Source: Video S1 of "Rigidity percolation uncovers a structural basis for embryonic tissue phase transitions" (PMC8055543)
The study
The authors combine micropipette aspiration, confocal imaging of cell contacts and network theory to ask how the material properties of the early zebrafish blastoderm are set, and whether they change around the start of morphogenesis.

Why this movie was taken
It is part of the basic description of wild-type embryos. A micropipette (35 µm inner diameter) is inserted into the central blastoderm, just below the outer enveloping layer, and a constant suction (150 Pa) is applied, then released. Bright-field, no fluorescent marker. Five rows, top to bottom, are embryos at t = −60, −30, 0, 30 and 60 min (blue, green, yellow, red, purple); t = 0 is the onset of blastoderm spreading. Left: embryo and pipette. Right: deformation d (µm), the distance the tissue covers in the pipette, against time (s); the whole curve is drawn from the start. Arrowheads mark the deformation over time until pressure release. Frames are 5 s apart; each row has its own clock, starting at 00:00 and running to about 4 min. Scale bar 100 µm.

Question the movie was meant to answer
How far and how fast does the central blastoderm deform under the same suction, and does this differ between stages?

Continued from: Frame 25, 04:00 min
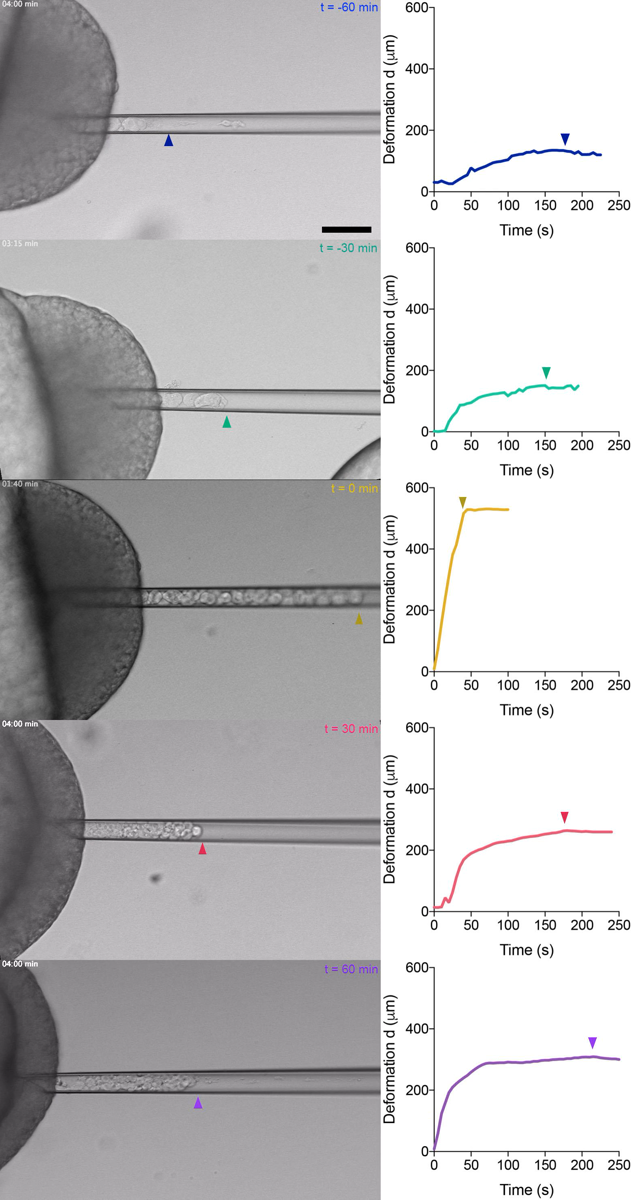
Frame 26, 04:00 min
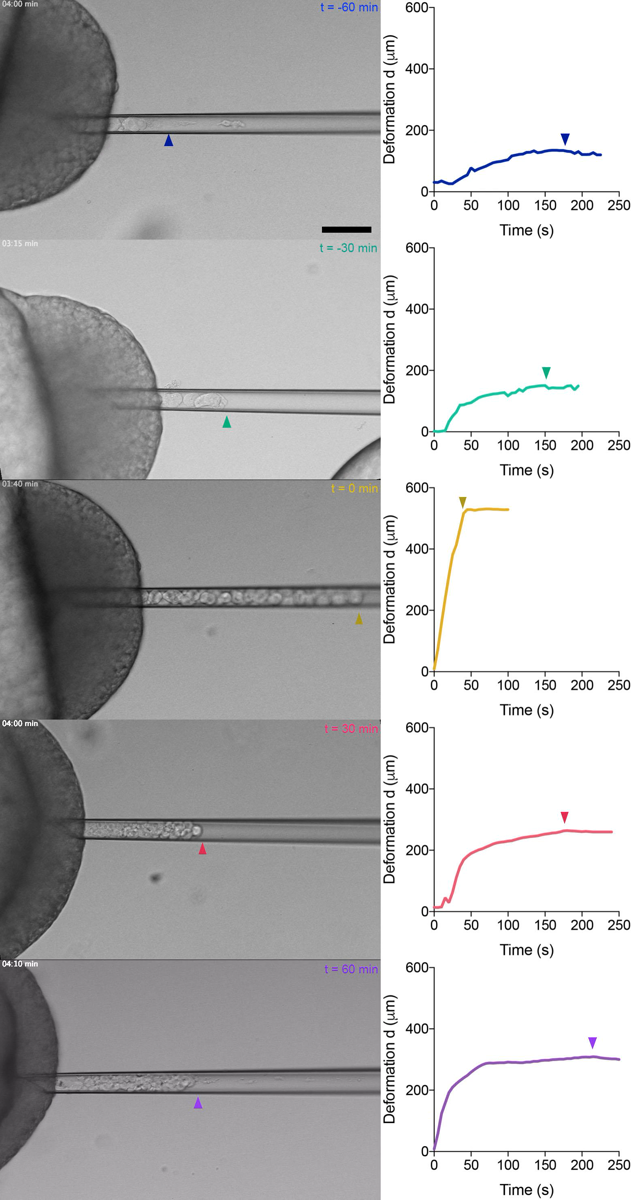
The 60 min blastoderm keeps almost all of its deformation, and it is the only tissue still being recorded, with 10 s of new evidence. About 35 s after its marker stopped, the packed column of deep cells slips back only about another 2 µm. In all it has returned some 6–8 µm at the front and 14 µm near the embryo, and the curve ends near 300 µm, only about 10 µm below its peak.

This refines how I read its near-arrest under suction. If stretched cortices and contacts alone had been balancing the pull, release should have brought a far larger recoil. The small, slowing return suggests a minor elastic part, while most cells settled into new neighbour arrangements and then resisted further exchange through high viscosity or a yield threshold. Two other explanations remain. Friction along the glass could produce both the arrest and the weak recoil, and the pale zone behind the column suggests that its link to the blastoderm had thinned, which would leave little to pull it back. Slower recovery may continue.

The other four recordings have ended and add nothing new. The stage difference stands, with one embryo shown per stage.

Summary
The blastoderm's deep cells form a material whose flow probably depends on how strongly they adhere, how many neighbours they touch and how tense their cortices are. Suction pulls them from below the enveloping layer into the pipette. At t = −60 and −30, a few large cells creep in, reaching about 100 and 125 µm by 01:30, and peaks of 135 and 150 µm by about 02:30–02:45. At t = 0, rounded cells stream about 500 µm within 40 s, so they must be changing neighbours. At 30 and 60 min, packed columns enter quickly, then slow, reaching about 260 µm near 03:00 and 310 µm near 03:30.

Release is inferred from the stopped markers. Afterwards most deformation persists, suggesting that slippage dissipated strain, although glass friction could also hold cells in place. The t = −60 cells recoil most, by about 40 µm at 04:00, half of it in one late step; the 60 min column retreats about 6–14 µm by 04:10, and the t = −30, 0 and 30 min fronts hardly move. Transient loss of connectivity could explain the fluid state at onset. Bright-field cannot show contacts, but a confocal movie of this study shows the rigid contact network breaking up at 0 min and largely rebuilt by about 50–60 min, which fits.

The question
Yes, the response differs between stages. Approximate peak deformations from t = −60 to 60 min are 135, 150, 530, 260 and 310 µm. The t = 0 tissue advances at about 12 µm/s. The 60 min tissue starts at about 9 µm/s but soon slows below 1; the 30 min tissue peaks near 7 µm/s, and pre-onset tissues at a few µm/s, then all creep. Frame 01:30 shows the contrast best; 02:20, 03:20 and 04:00 show creep and recovery.

The movie answers clearly for these five embryos, partly for stages in general: one embryo is shown per stage, suction durations probably differ, and large early cells may obstruct the bore. It does not measure viscosity or its cause.

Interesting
1. The 60 min tissue initially flows almost as fast as t = 0, then nearly arrests, while a pale zone with few sharply outlined cells opens between its packed column and the embryo. Later tissue may differ mainly in failing to sustain flow, through contact strengthening, jamming, wall friction, or thinning of the link to the source tissue. The pattern is clear; the cause, and whether the pale zone is truly empty, are uncertain. Test with stepped pressures, wider and non-stick pipettes, and membrane imaging during suction.

2. The t = 0 cells enter as rounded bodies with gaps, then press together once the flow stops; later columns are packed throughout. Contacts may be sparse at onset, or fast flow may tear them and stopping lets them re-form. I am confident of the change in spacing, not its origin. Test by imaging contacts and interstitial fluid before and during suction, then altering cadherin adhesion.

3. The t = −60 cells give back about a third of their deformation, the 60 min column only about 2–5%, and the 30 min column almost none. Early tissue may store more elastic strain in tense cortices, or simply grip the glass less; the sudden late step favours release from the wall. Confidence is low, with one embryo. Test with matched deformation, longer recovery, coated glass and mild myosin inhibition.

